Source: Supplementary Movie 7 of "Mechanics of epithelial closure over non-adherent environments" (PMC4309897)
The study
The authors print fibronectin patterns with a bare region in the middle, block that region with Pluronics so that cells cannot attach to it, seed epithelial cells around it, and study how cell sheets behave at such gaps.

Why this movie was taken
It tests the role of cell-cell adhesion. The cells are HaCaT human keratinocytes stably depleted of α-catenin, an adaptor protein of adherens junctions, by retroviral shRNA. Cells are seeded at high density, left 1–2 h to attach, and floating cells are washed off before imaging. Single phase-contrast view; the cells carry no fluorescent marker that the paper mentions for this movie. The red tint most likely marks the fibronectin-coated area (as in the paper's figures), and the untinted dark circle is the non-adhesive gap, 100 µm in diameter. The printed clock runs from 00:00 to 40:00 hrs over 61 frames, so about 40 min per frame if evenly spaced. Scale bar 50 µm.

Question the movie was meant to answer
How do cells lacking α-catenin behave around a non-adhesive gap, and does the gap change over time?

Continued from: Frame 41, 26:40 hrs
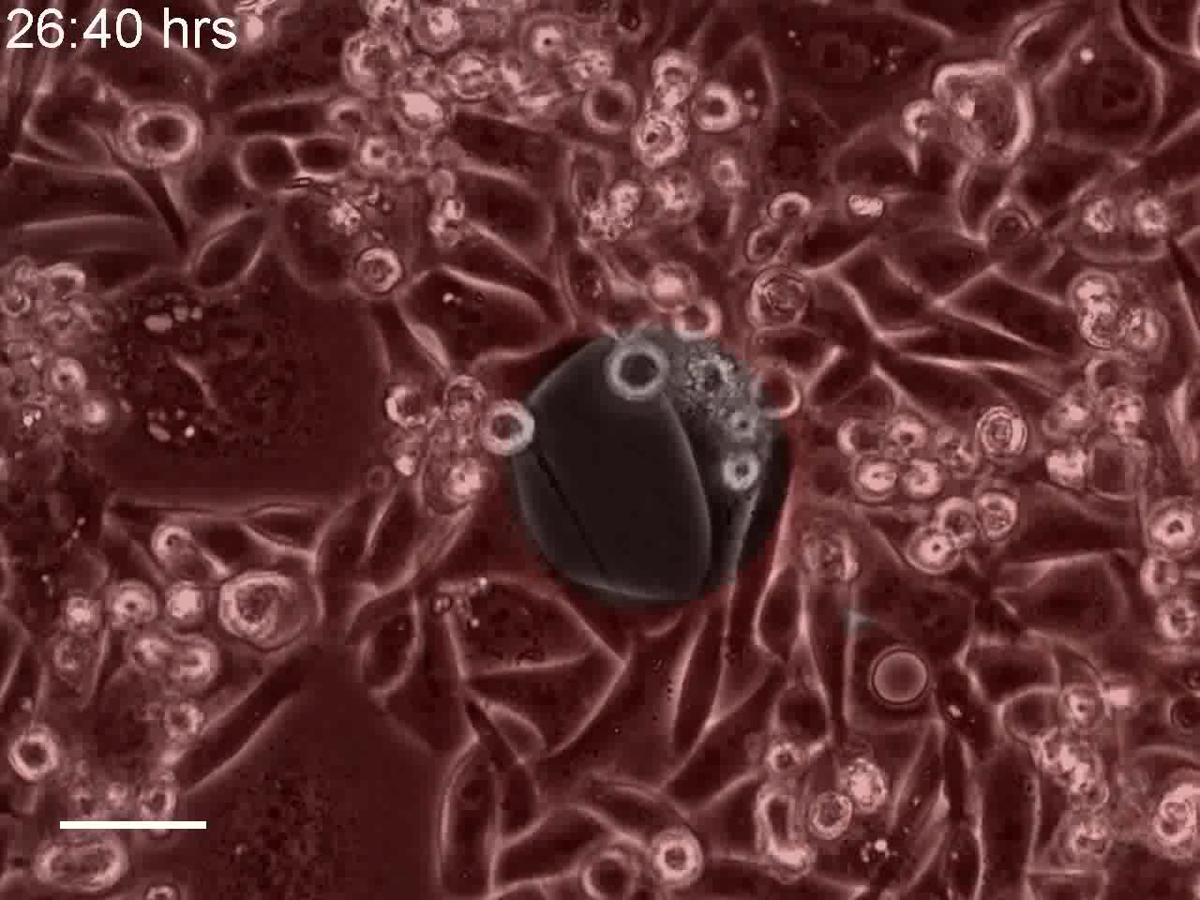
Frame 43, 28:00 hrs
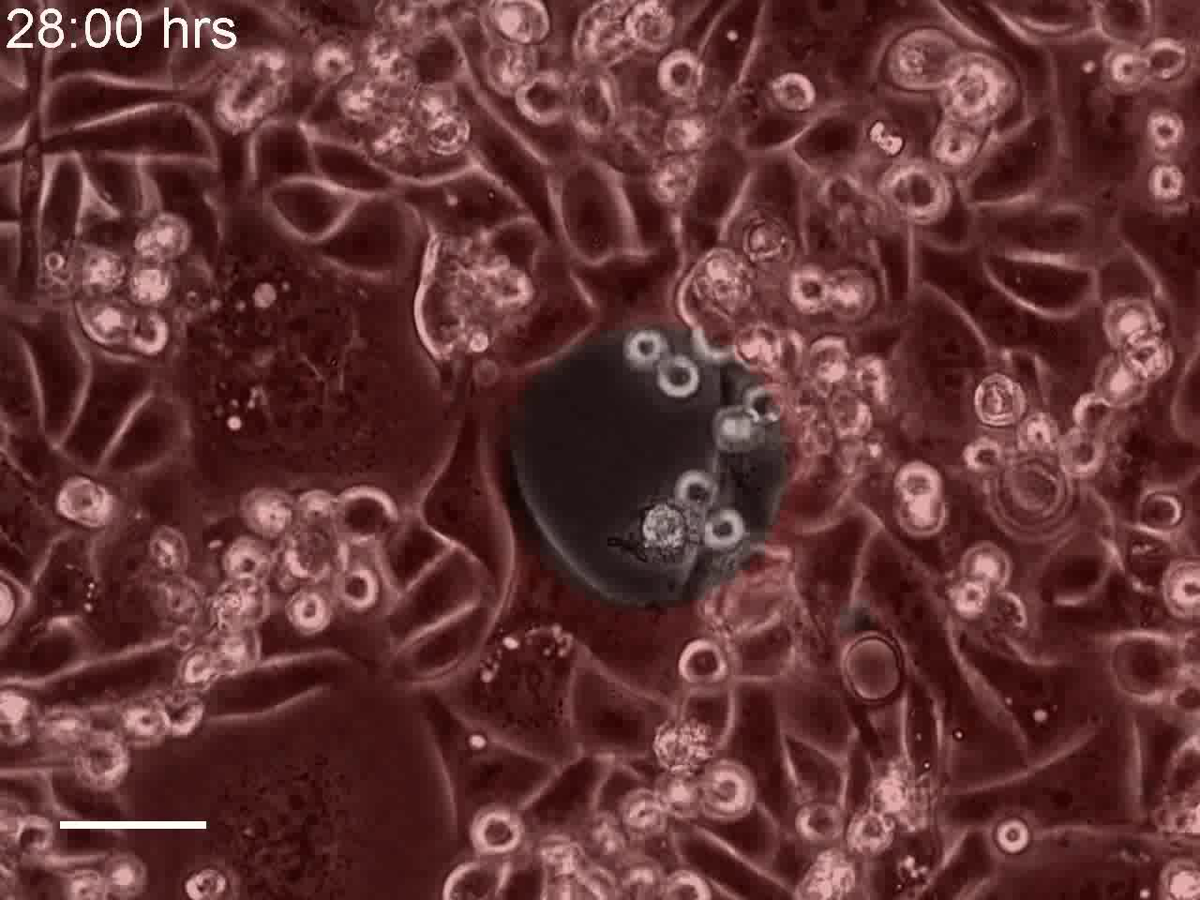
The α-catenin-depleted keratinocytes lose more of their cover on the left, and the gap's largest opening now spans its left and centre. The thin dark strand along the left side lasts through 27:20 and is gone by 28:00, leaving a shallow curved edge close to the lower-left rim. That edge bows outward, as expected of a contractile margin pulled back between fibronectin anchorages after a bridge releases, though neither a break nor a sideways sweep was captured. The remaining bridge stays confined to the right, its inner edge partly hidden by round cells.

A blebby, granular cell, probably dying, shifts from the upper right to the lower centre of the gap between 27:20 and 28:00, about 35 µm if it is the same cell. It is more likely carried by a moving bridge or drifting than crawling, since round cells over the Pluronics still show no spreading. More round cells collect along the right rim, but this crowding brings no coordinated inward advance.

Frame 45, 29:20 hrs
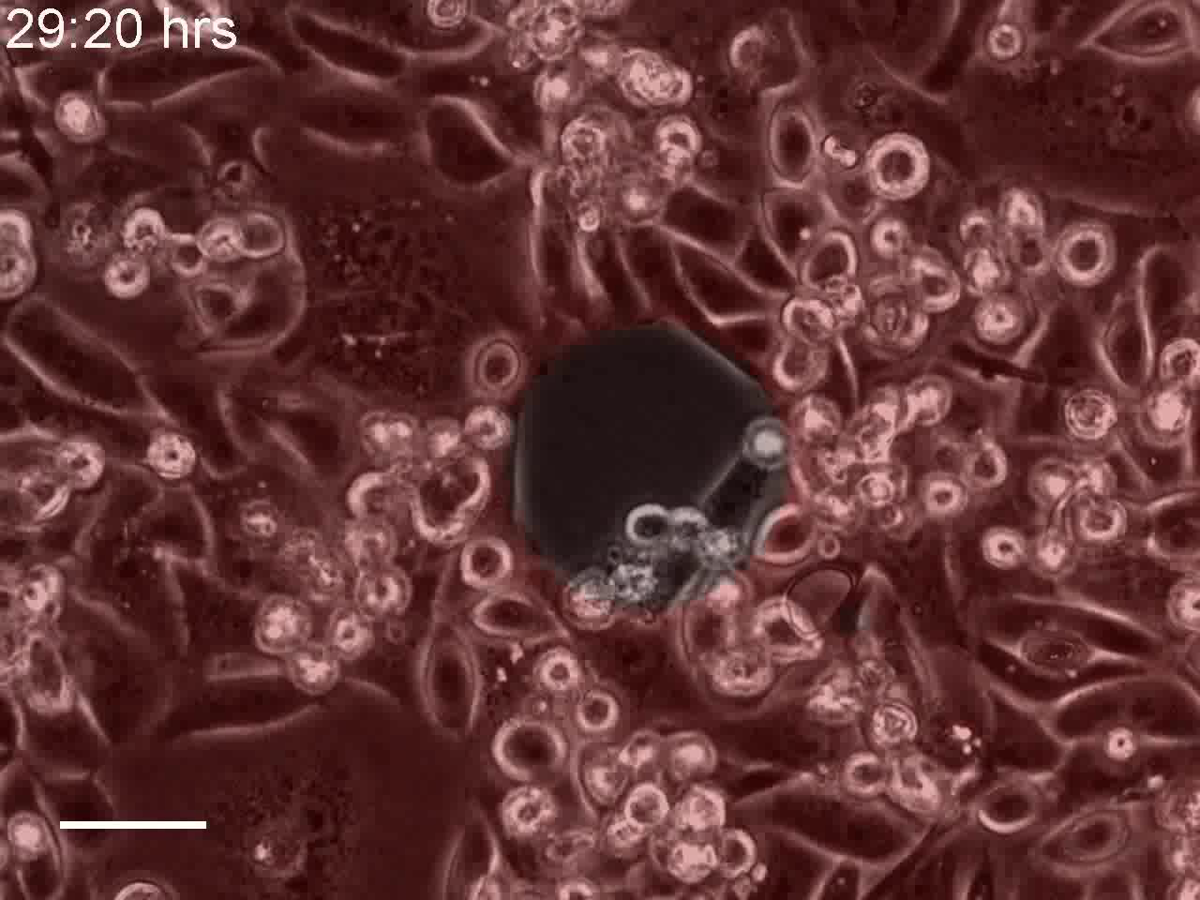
The α-catenin-depleted keratinocytes lose still more cover, leaving about two thirds of the gap visibly open. The right-hand bridge tilts clockwise: by 28:40 its inner edge slants, and by 29:20 only the lower right remains crossed, as its upper attachment shifts down the right rim. The blebby cell and nearby round cells move the same way, to the lower rim, which supports their being carried by the bridge, though loose drift remains possible. On the lower left, the edge lengthens into a straight chord by 28:40, then disappears by 29:20, probably released or retracted to the fibronectin. Only a short edge cuts across the upper right.

The surrounding cells remain motile. The giant flat cell left of the gap shifts roughly 40 µm up and toward it, and clustered round cells reach the left rim, yet neither extends over the Pluronics. Substrate crawling thus brings cells to the border, but without effective junctional coupling their arrival does not become lasting cover.

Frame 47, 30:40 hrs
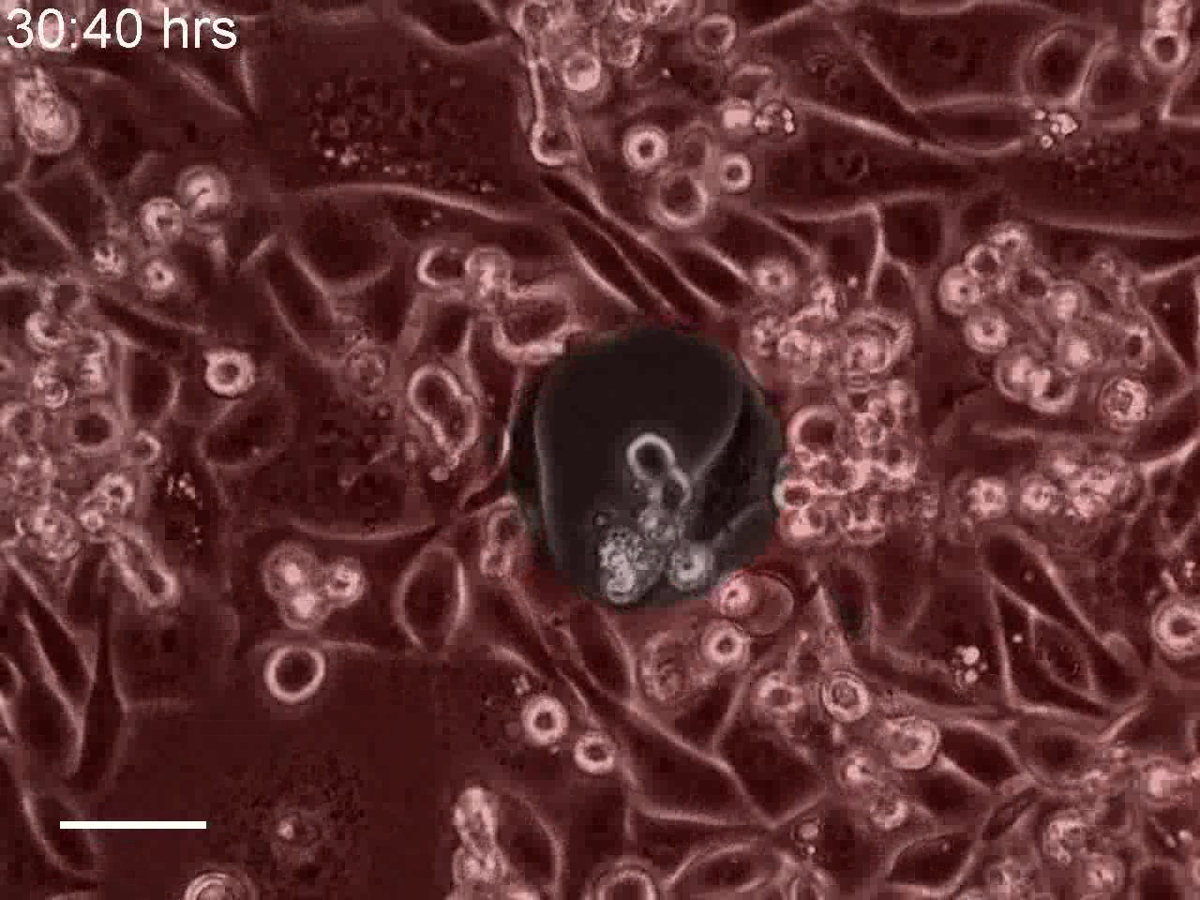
The α-catenin-depleted keratinocytes win back part of the gap, again with bridges from opposite sides rather than a shared front. On the right, the bridge reverses its clockwise tilt. The upper end of its free edge climbs from mid-rim to the upper right by 30:00 and swings further inward by 30:40, perhaps joined by the cell that made the short upper-right edge. On the left, a new edge appears just inside the rim by 30:00 and lies slightly further in by 30:40. Both edges bow outward, as expected of contractile margins held at fibronectin anchorages. Somewhat under half of the gap is now visibly bare, and the round cells over its lower part hide more.

One round cell shifts about 25 µm inward as the right-hand edge advances, probably carried by it; none spreads on the Pluronics.

The giant flat cell that had approached the gap now moves about 60 µm up and away from it, while round cells pack against the right rim. Neighbours thus keep crawling independently, so this regained cover may again be temporary.

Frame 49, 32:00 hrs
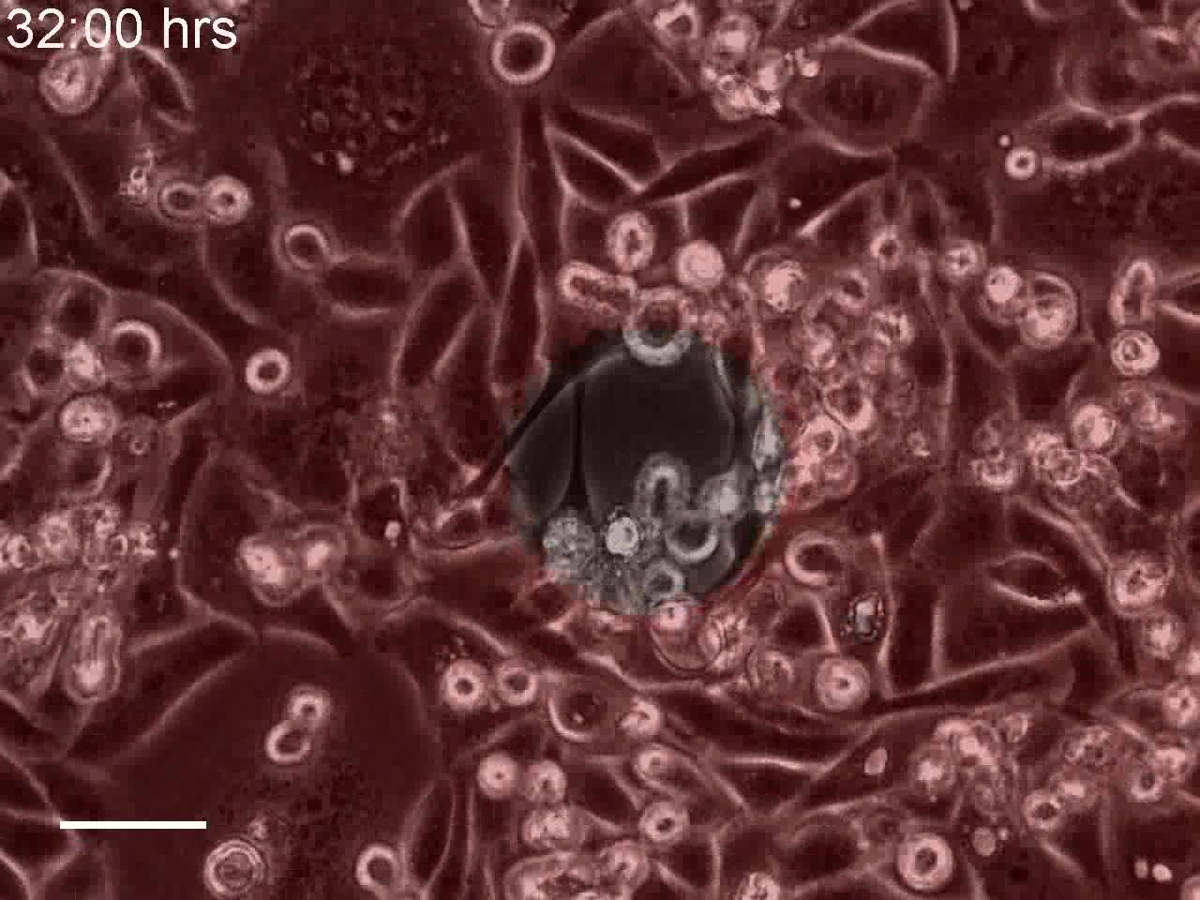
The α-catenin-depleted keratinocytes trade one bridge for another. By 31:20 the right-hand edge that had swung inward is gone, leaving only a thin margin near the right rim at 32:00, so that gain was indeed temporary. On the left, a thin dark strand stands upright across the gap by 31:20. It may be the left-hand bridge from 30:40, narrowed under actomyosin tension as its ends crawled inward along the fibronectin, or a different cell. The strand persists to 32:00 with a flared lower base, as expected of a stretched cell pulling on its anchorage, while an elongated cell cuts across the upper left. Bare surface still separates these spans.

More round cells sit over the lower gap and along the rim, still without spreading, so their presence is not closure. Within the layer at lower left, a large round cell becomes two smaller ones, probably by mitosis. Proliferation therefore seems to continue, yet these cells still form no coherent advancing sheet.

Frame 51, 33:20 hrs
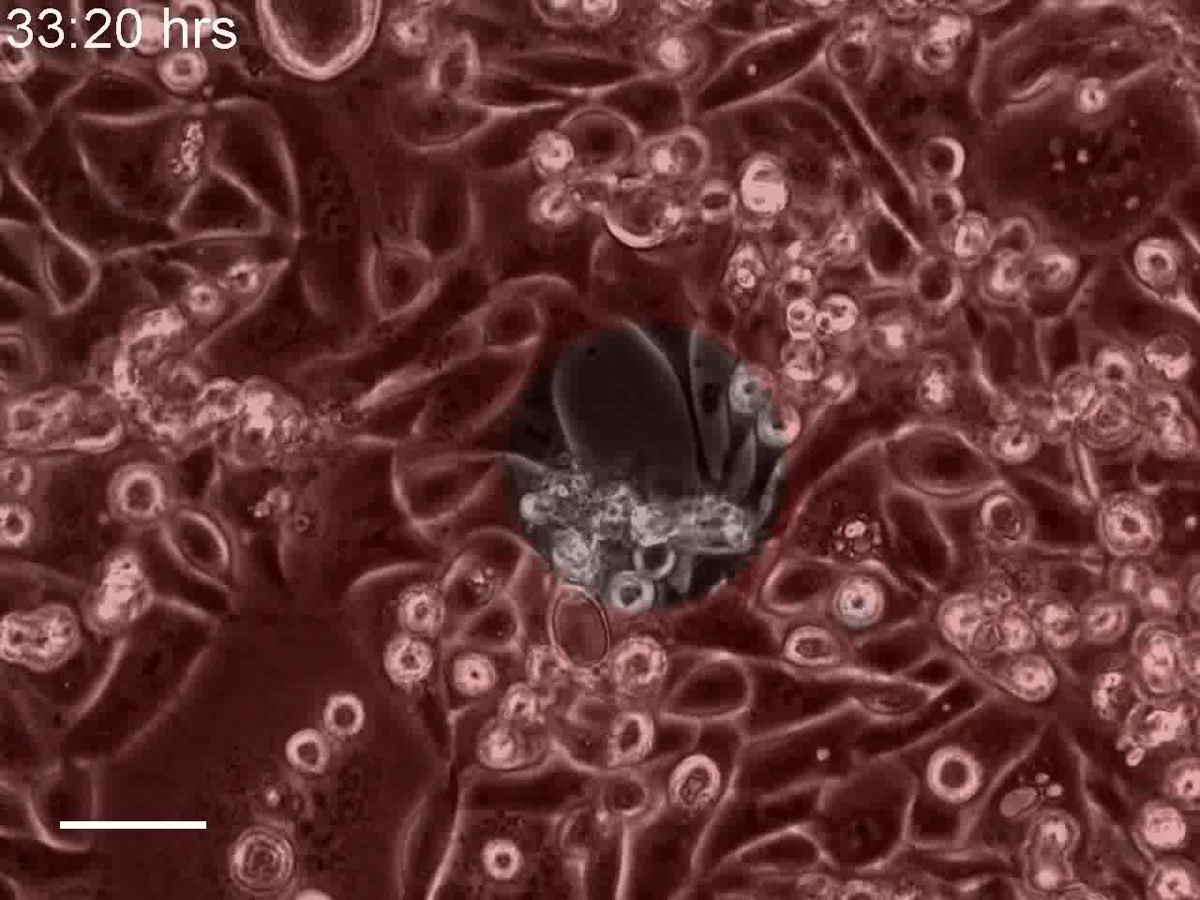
The α-catenin-depleted keratinocytes regain cover from both sides, again as separate bridges. On the right, the thin margin becomes a dark strand by 32:40. By 33:20 its upper end lies roughly 30 µm inward of where the margin met the rim at 32:00, having moved about 15 µm in each 40 min step, and its edge tilts across the upper gap, while slender cells behind it leave narrow, leaf-shaped spaces between them. The upper anchorage has probably crawled along the fibronectin rim. On the left, the upright strand gives way to broader cell cover whose edge stays at about the same place, perhaps because the strand's cell widened or others filled in behind it.

One clear oval opening remains, about a quarter of the circle. Round and granular cells gather in a band across the lower gap; they may lie on a bridge, but they hide what is beneath and still do not spread. The presumed daughters at lower left have separated yet remain round, perhaps because they sit on the giant cell, out of reach of fibronectin; two loose cells are also possible.

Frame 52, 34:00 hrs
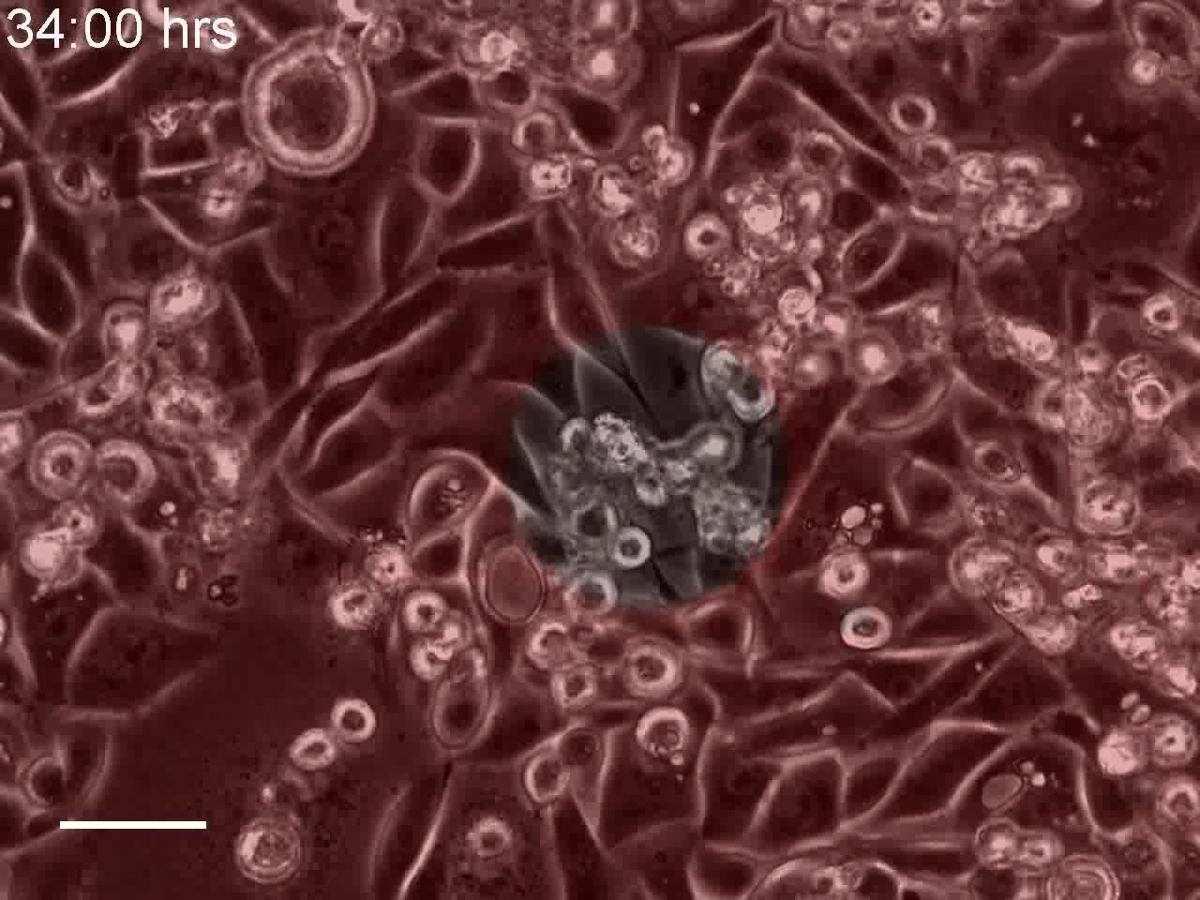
The α-catenin-depleted keratinocytes break up the last clear opening without demonstrably sealing it. The single oval space at 33:20 is replaced by several smaller bays. The right-hand strand now runs as a dark seam further inward, its upper end shifted about 25 µm along the rim if it is the same strand, probably by crawling on fibronectin. The smooth area left behind it matches the bare Pluronic surface in tone, whereas cell bodies over the gap are clearly darker, so this bridge seems to have swept across and uncovered surface in its wake; a very thin suspended cell cannot be excluded. From the upper left, edges form pointed, leaf-shaped bays, as expected of separate stretched cells pulling toward different anchorages rather than a shared contractile ring, and these bays also look bare.

The visible bare surface is at its smallest yet, perhaps a sixth to a quarter of the gap. Much of that fall comes from round and granular cells, which shift roughly 20–25 µm from the lower band toward the centre, probably carried on moving bridges, and hide what lies beneath. Round cells that have not spread are not cover, so this frame shows a gap crossed by many separate cells, not a closed one.

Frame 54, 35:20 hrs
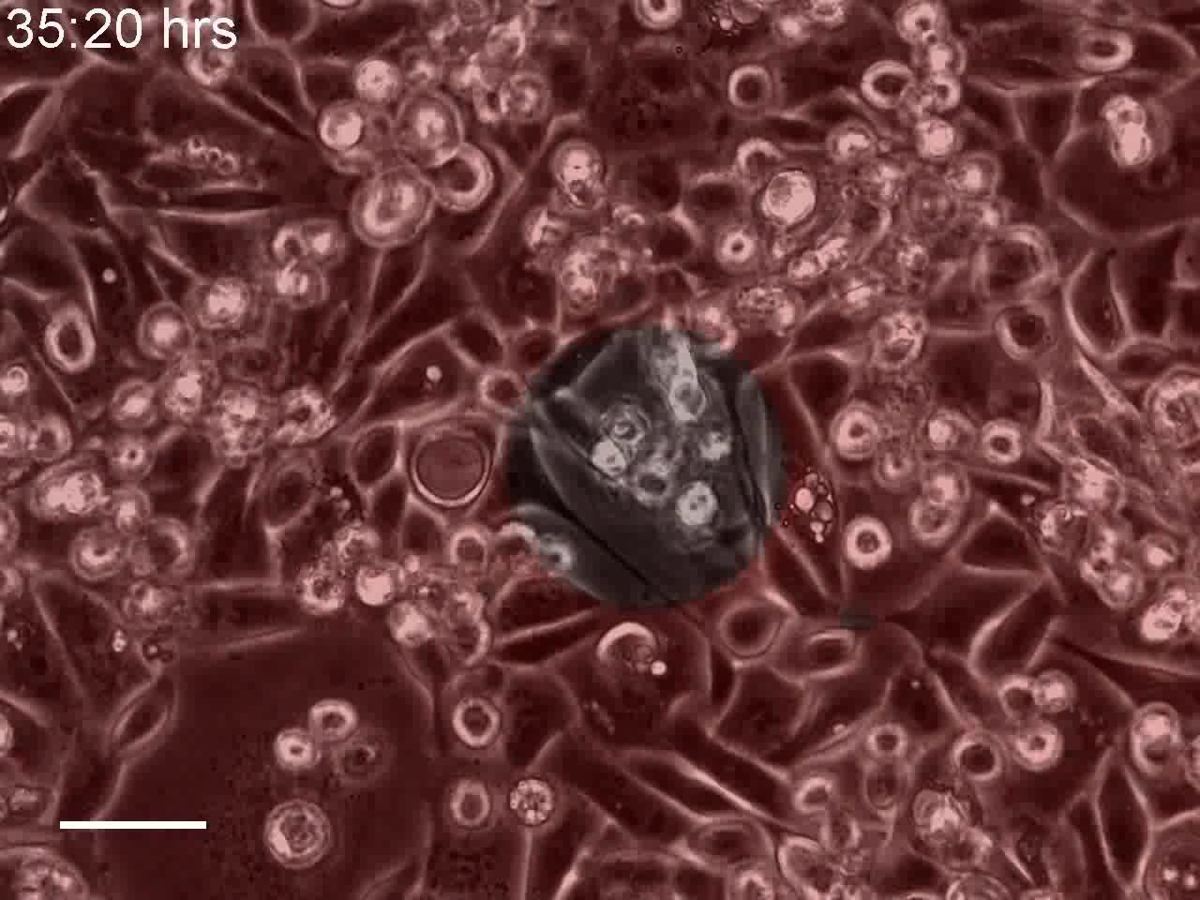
The α-catenin-depleted keratinocytes rearrange their bridges once more, and bare-looking surface stays visible throughout. By 34:40 the leaf-shaped bays at the upper left have merged or shifted into a window at the top and a broad smooth area along the lower left, crossed by few cells. By 35:20 a dark cell body has moved in from the left rim and tapers into a thin strand running diagonally to the lower rim, with smooth surface on both sides, while slender cells lie close to the right rim. The tone of this surface is close to that of the empty Pluronics, so it is most likely open, although a thin suspended cell could look similar. Long strands that end in a taper fit single cells stretched between fibronectin anchorages.

A cluster of round cells remains near the middle without spreading and hides part of the gap, so its exact open area cannot be told. A cluster of vesicles, probably inside or on a rim cell, moves about 15–20 µm toward the gap, mostly before 34:40, yet stops on fibronectin, consistent with individual movement continuing without coordinated sealing.

